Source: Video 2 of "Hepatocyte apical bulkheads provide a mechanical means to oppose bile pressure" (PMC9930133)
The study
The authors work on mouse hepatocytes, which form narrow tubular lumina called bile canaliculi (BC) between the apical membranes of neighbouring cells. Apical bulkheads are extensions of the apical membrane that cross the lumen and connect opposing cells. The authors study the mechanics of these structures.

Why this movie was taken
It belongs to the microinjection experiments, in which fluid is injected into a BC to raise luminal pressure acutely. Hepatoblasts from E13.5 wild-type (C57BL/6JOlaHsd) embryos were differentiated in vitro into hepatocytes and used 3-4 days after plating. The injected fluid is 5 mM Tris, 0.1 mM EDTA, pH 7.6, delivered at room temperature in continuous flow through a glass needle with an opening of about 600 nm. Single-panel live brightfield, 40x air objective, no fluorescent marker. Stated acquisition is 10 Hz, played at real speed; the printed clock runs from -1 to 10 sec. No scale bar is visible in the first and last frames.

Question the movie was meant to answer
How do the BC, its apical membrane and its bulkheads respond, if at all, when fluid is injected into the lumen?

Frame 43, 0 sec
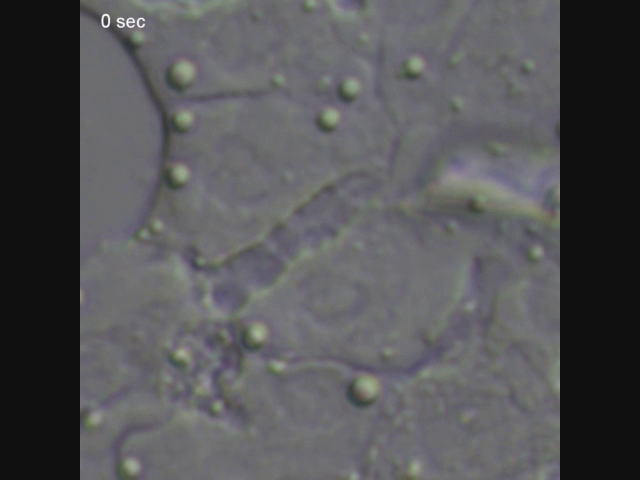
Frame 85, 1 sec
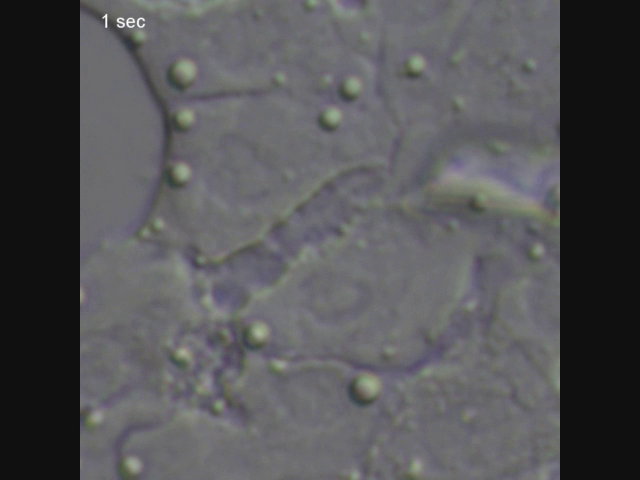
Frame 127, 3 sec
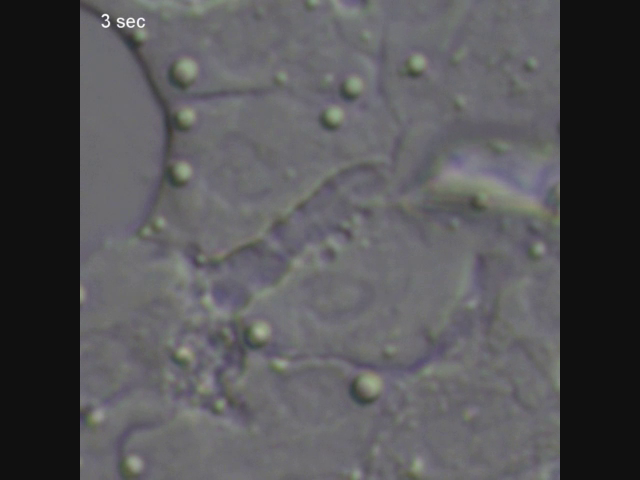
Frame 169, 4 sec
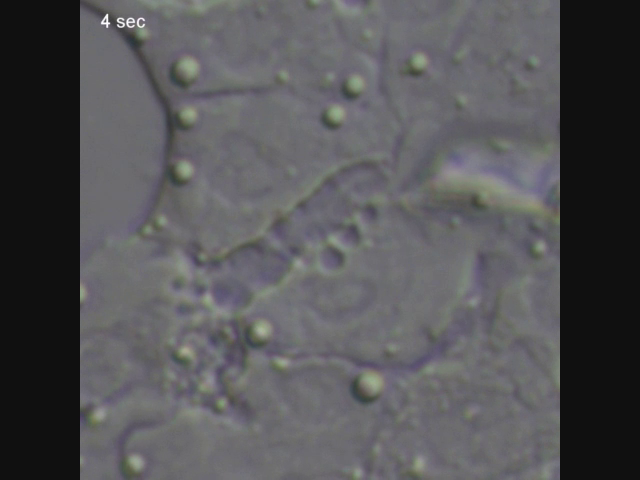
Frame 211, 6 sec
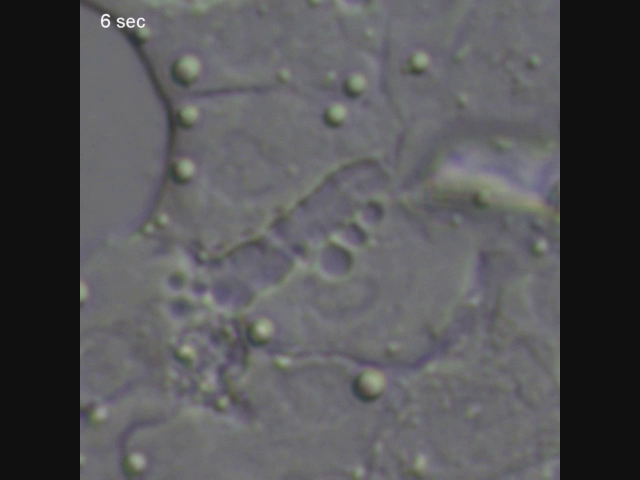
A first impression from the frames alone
The dominant bleb arises close to where a bulkhead-like partition disappeared seconds earlier. Frames and earlier notes: a thin partition bows and vanishes at about 0.5 sec. From about 2-3 sec the pocket that becomes the largest bleb grows close to its lower attachment. Inference: breaking a bulkhead may tear or strip the cortex at its root and so seed a hernia. If so, bulkhead failure and apical blebbing would be two steps of one failure sequence. One event in a row of several pockets could be coincidence.

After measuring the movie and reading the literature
Biggest bleb grows near a fading lumen partition
In the one injection movie available, a faint cross-line in a bile canaliculus slid about 0.7 µm and faded, and within about 0.3 s the pocket that became the largest bleb began to deepen roughly 1.7 µm away; this single event is no closer than chance would often give, and the line may not have been a true bulkhead.

First, the limits. This is one fading line and one dominant bleb in one injection movie. No marker shows that the line was a bulkhead, no other movie repeats the experiment, and the distance test came out at chance.

A bile canaliculus is inflated through a needle. The first reader saw a thin partition bow and vanish, then the largest bleb grow nearby, and proposed that a broken bulkhead tears the cortex at its root.

The line is there, but faint. It slides about 0.7 µm towards the needle and loses more than half its contrast between frames 43 and 52; a weak ridge remains. The drop exceeds 14 of 14 cytoplasm lines, modestly, though comparable drops occur elsewhere in the lumen at frames 31-37. Focus is steady. The bulkhead the authors arrow, about 3 µm away, persists.

The bleb's first slit appears at frames 49-55, within about 0.3 s of the fade rather than 2-3 s, and about 1.7 µm from the estimated foot. Some results favour the reader: the pocket's front sped up just afterwards, three of five lower-wall pockets lie within 17 px of the lost foot against one of five for the intact foot, and nearer pockets tend to start earlier (nine pockets, p=0.08).

Other results do not. The front was already creeping outward before the fade. The dominant pocket is nearest of three large ones but third of five overall; a random site would be as close about one time in three, and never less than one in ten over the foot positions tried. Six of nine timed pockets lie 5 µm or more away, five of them in neighbouring cells. Cutting a bulkhead in Video 4 widened the lumen by 12% at once; here no step occurs at six of six positions. That is not decisive, because many of the paper's own cuts gave no widening and shallow cuts should give little. Videos 4 and 5 show no bleb at cut stumps, but an uninjected, actin-labelled lumen cannot test this.

I favour ordinary pressure-driven blebbing with a weak fold displaced or lost nearby (about 65%). Fading and timing are seen; rupture and cause are untested.

The paper reports the blebs and says injection never removed bulkheads; Fig. 3, the only figure of this experiment, follows the persistent one. The nearest paper, PMC10481669, shows bulkheads disappearing with vesicle budding over hours. What is left as new is one sub-second coincidence. The deciding test is bulkhead ablation before injection with membrane and actin markers, mapping bleb sites against cut and intact feet.

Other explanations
A. Bulkhead rupture seeds the bleb (first reader). For: 0.1-0.3 s timing, about 1.7 µm, acceleration after the fade, clustering of 3 of 5 lower-wall pockets, and a bright stump-like wall patch growing into the lumen at f49-91. Against: chance-level distance, no width step, front motion before the fade, 6 of 9 pockets far away. About 13%.
B. Reverse order: the nascent pocket pulls or reorients the fold so it leaves view. For: earlier front motion; two ridges converge at about s=72 just before the fade; residual ridge at s=66. Against: the front is faint. About 15%.
C. Optical or compression artefact only. For: 2-4 grey levels, smeared frames before about f20, equally large drops elsewhere on the lumen axis at f31-37. Against: sliding over several independent exposures, steady focus, drop beyond 14 of 14 cytoplasm lines. About 7%.
Why one pocket dominates could be coarsening among inverse blebs, as modelled in PMC9944300; not tested here.

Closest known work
Nearest: PMC10481669 (passages opened): under DCA, hepatocyte canaliculi swell, bud vesicles and collapse, and bulkheads shorten and disappear. Same: pressure, bulkhead loss and budding together. Differs: 15-min frames over hours, and no claim that a bleb starts at a lost bulkhead.
PMC9930133 (opened): same movie; blebs reported, bulkhead loss denied, no site link.
PMC8329733 (passages opened): stripe loss coincides with lumen bulging, not blebs.
PMC9944300 (passages opened): inverse blebs from pressure and local cortex weakening; endothelium, model.
PMC5532237 (abstract only): concave regions favour blebs in Dictyostelium.
Gupta 2017: not opened.
Left as new: only a sub-second coincidence of one fading line and one bleb start, n=1.

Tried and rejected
Global focus jump (rejected). Drift (registered). Pure noise (drop exceeds cytoplasm null modestly). Apparent 4-px width fall at s=66 (edge picker jumps to the bright wall patch). Front tracking at s=82 (jumps, not used). V5 width at the bulkhead (picker catches the bulkhead before the cut; V4 used). Absence of blebs in V4/V5 as a control: withdrawn as evidence, since an actin dye may not show a fresh bleb, these lumina were not injected and V5 deflates. The claim that blebs beside the intact bulkhead meet the reader's refutation test: withdrawn, because the one such small pocket is 10 px from the lost foot and 13 px from the intact one. Fixed-spot onset times lag true starts because spots are final positions, and there the next pocket crosses 25% at f100, before the dominant one at f103.

